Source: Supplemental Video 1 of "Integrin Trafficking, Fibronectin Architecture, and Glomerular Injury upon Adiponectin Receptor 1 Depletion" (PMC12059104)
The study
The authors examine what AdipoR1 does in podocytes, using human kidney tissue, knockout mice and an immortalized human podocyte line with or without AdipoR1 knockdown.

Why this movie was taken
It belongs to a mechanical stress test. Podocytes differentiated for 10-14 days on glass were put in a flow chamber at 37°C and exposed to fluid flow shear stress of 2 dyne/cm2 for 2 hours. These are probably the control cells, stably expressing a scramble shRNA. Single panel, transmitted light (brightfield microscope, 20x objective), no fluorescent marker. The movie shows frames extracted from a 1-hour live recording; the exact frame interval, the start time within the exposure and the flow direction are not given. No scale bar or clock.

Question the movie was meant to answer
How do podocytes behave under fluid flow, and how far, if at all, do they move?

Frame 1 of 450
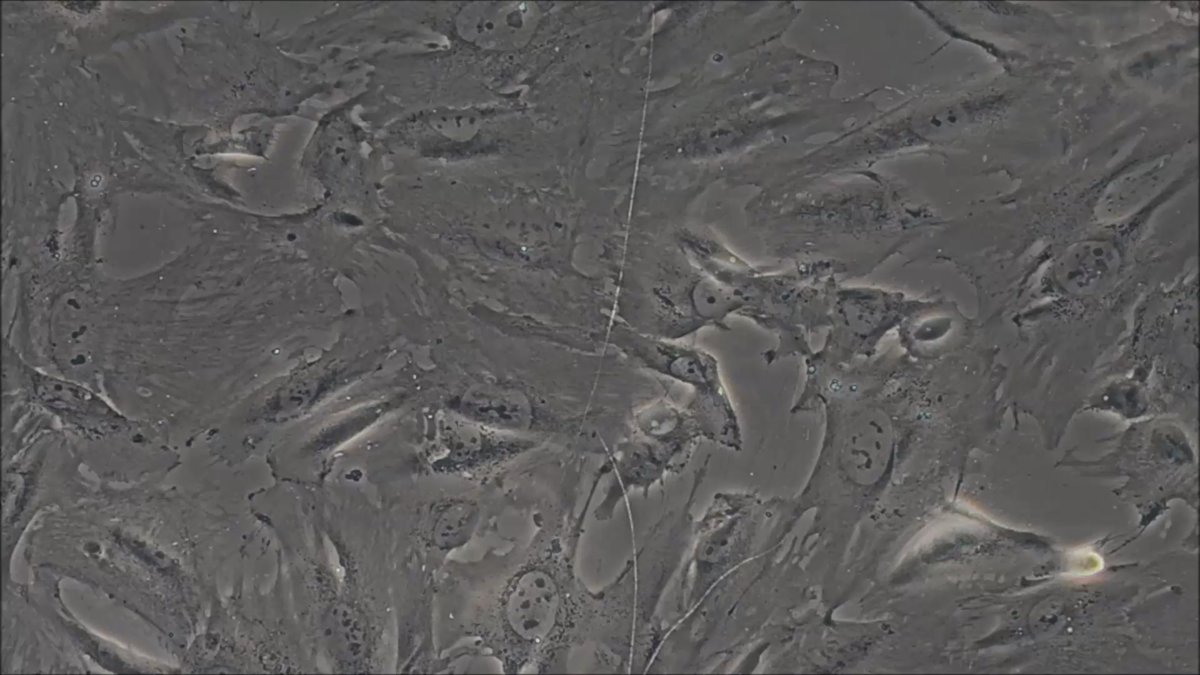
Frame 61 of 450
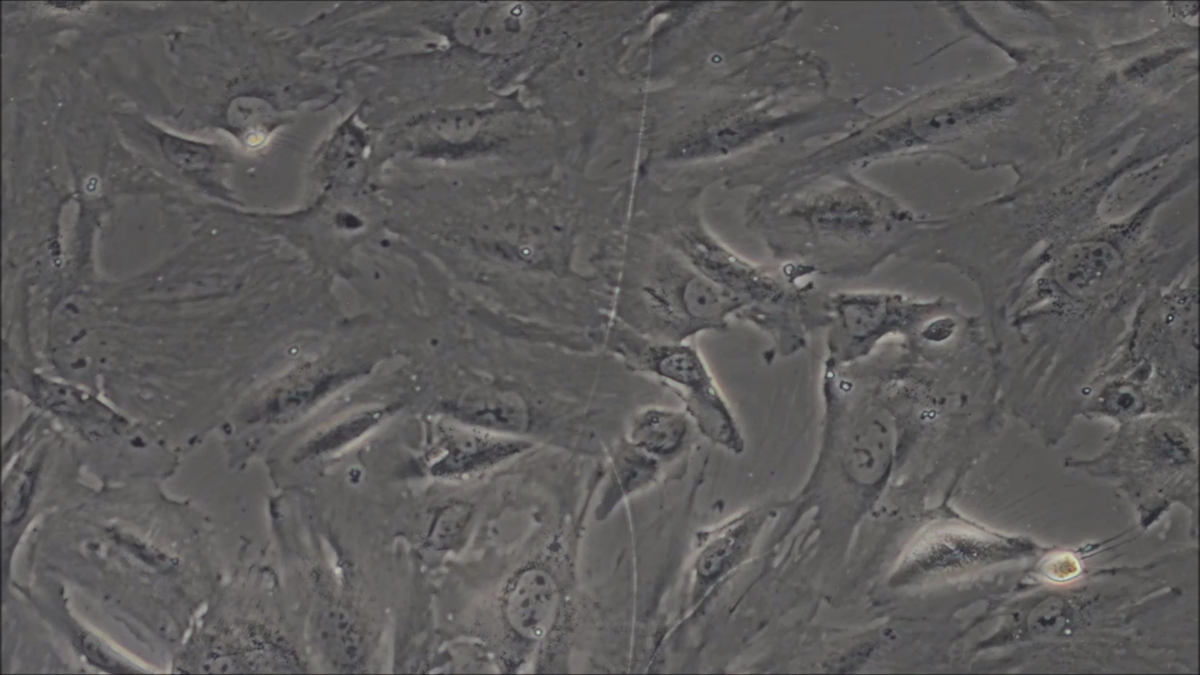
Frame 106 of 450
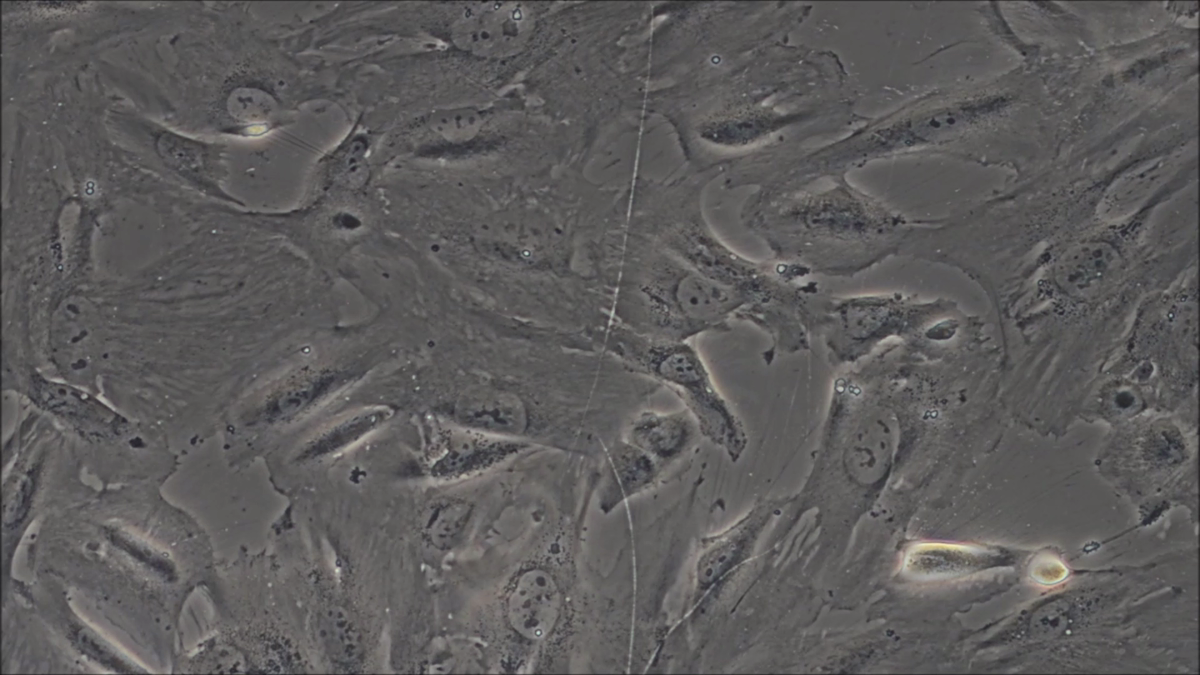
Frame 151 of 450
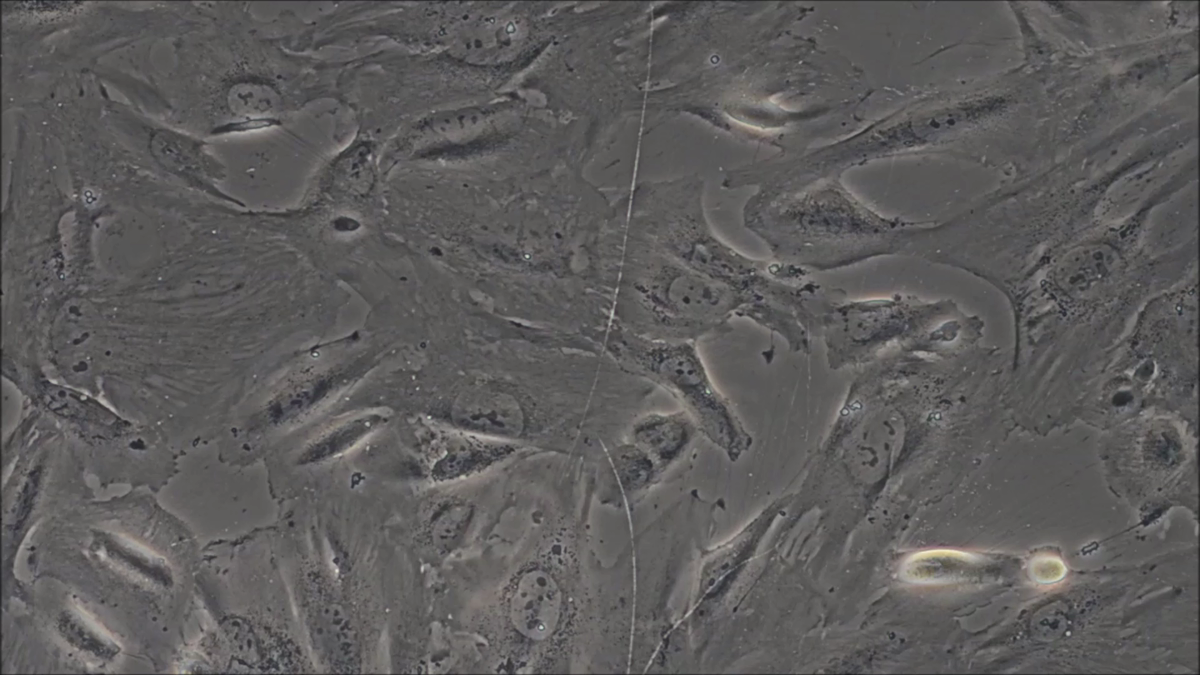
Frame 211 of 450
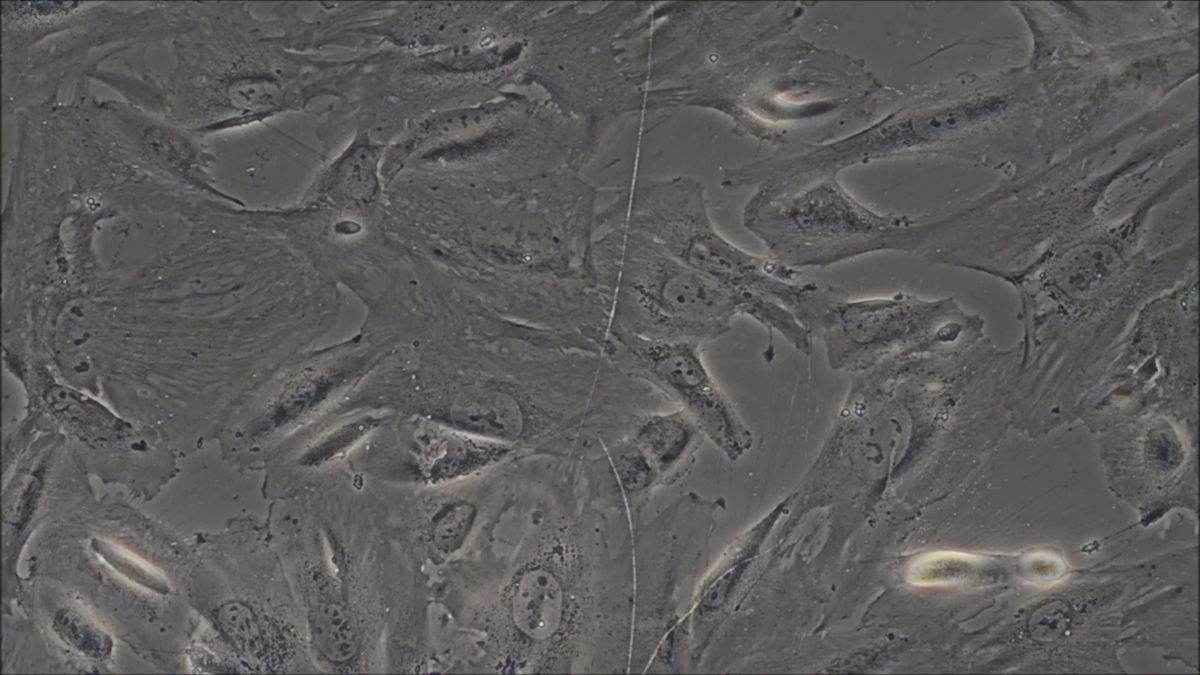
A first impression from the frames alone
A loose particle appears to roll one way over a podocyte, which could give the missing flow direction. Seen: one of a cluster of small refractile particles separates from its neighbours at frames 25-38. It appears progressively farther from the central gap at frames 50 and 61 and is gone from the close-up by 88. Its path is nearly straight along the long axis of the field, the same axis as the brief streaks at 286-299 and 349. The other particles stay near the cell margin. Inference: a weakly bound particle rolling under shear should travel downstream, so flow would run from the central gap toward the end of the field holding the thick lobes. The notes left this sense unknown, and it decides whether cell shifts are with or against flow. The step length grows, as if grip were lost progressively, but linking the particle across separate images is uncertain.

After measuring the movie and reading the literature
Loose specks move one way under flow
Six of six loose specks that travelled far over the podocytes moved from left to right, along the line of a streak of passing debris, so the unrecorded fluid flow probably ran left to right.

The decisive tests could not be run: there are no inlet records, beads, flow reversal, no-flow control or fast images. The flow direction below is therefore an inference from motion.

The motion itself is real. The movie is 30 distinct images taken 120 s apart. In the first five, the named bright particle lies at x = 851, 869, 896, 960 and 1091 px on a nearly horizontal line, then is gone. Its neighbours stay in place, and stage drift is far too small to explain it.

One particle cannot set a direction, so I searched the whole movie. Six bodies, the named one included, travelled at least 40 px, and all six went right (p = 0.03). Five of them run within about three degrees of horizontal, matching a streak of passing debris. A direction-blind search gave 39 rightward and 10 leftward links, against about 9 and 11 when images from the wrong times were paired. I then looked at the links outside the six. Many on both sides were mislinks or cell edges, and no leftward link was a far-travelling free particle. The link numbers support the six particles but are not independent evidence.

Some measurements go the other way. Over all small tracked features, 19 moved right and 21 left by at least 8 px, so the bias belongs to the far travellers only. A 39 px leftward track moved largely with its surroundings, and a few bodies creep left slowly, probably carried by cells. Two of the six stepped back once, by 4 and 6 px.

The best reading is that weakly held debris is dragged downstream in steps, with flow from left to right. Rolling is untested, because sliding or hopping would look the same. Progressive loss of grip fits the named particle and perhaps one other, which crept for about 20 minutes, jumped and vanished. Others slowed or stopped.

Whether cells shift with the flow remains open. Average texture motion is near zero, but large leftward shifts outnumber rightward ones.

The knockdown movie had no verified far traveller, so it cannot test the direction. The paper plots only distance moved (Figure 6D); its flow supplement, Supplemental Figure 7, shows YAP staining. Stop-and-go bead motion under shear is known (PMC11894259). What remains new is a modest calibration of this one movie.

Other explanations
1. Transport by the cell cortex or a moving edge (about 12% as general cause). For: P3 creeps slowly at first; a dark body near (439,341) moves 21 px left in 13 steps; two bodies near (480,189) creep left together. Against: large steps, one shared direction over several cells.
2. Wrong linking (about 3% for P1). For: a 132 px last step and 120 s gaps; the automatic search did mislink other bodies over 77-118 px and did not itself return P1 links. Against: constant look and one candidate per image along P1's line; P2-P5 have short steps.
3. Stage drift or focus (<1%). Neighbours fixed, drift at most 3.2 px.
4. Settling on a tilted chamber (about 3%). Not excluded; match to the streak axis favours flow.
5. Bodies moving against flow (about 3%). Not excluded directly; no live crawling is visible.

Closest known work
PMC11894259 (opened by search words) is nearest: fibronectin-coated beads on an integrin-coated surface show stop-and-go rolling at 0.1-0.7 dyn/cm2. Same: intermittent motion of weakly bound particles under shear. Differs: purified surface, designed ligands, 100 frames per second. Left as new: only the instance, unidentified debris on podocytes, and its use to read this movie's flow sense.
PMC12788633 (opened by search words): human podocytes at 1 dyne/cm2; no particle motion in the passages returned.
PMC8384253 (opened): zebrafish vesicles; no match for rolling or arrest.
PMC4928115 (search listing only): neutrophil micro-jumps when a tether breaks.
PMC5310897 (search listing only): shear-activated osteoblast migration; cells, not debris.

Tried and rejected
Spot detector missed the named particle in most images; template match too strict. Counting all features is not useful for flow but is reported: bright links of 4 px or more, 16 right and 4 left; dark, 39 and 24; net tracks of 8 px or more, 19 and 21. The 39:10 link sign test (p=4e-5) is rejected because links repeat particles and include mislinks. Six of the 39 rightward links were not inspected. The streak search mostly returned cell edges. A leftward chain near (270,588) and a feature near (303,366) were cell-edge structures. Cell texture: tile mean dx -0.17 +/- 0.17 px per 3 images, 14 tiles right and 18 left, but blocks shifting 3 px or more were 263 right and 379 left, so absence of cell drift is not claimed. A horizontal-looking blip in the knockdown movie was seen but not measured.

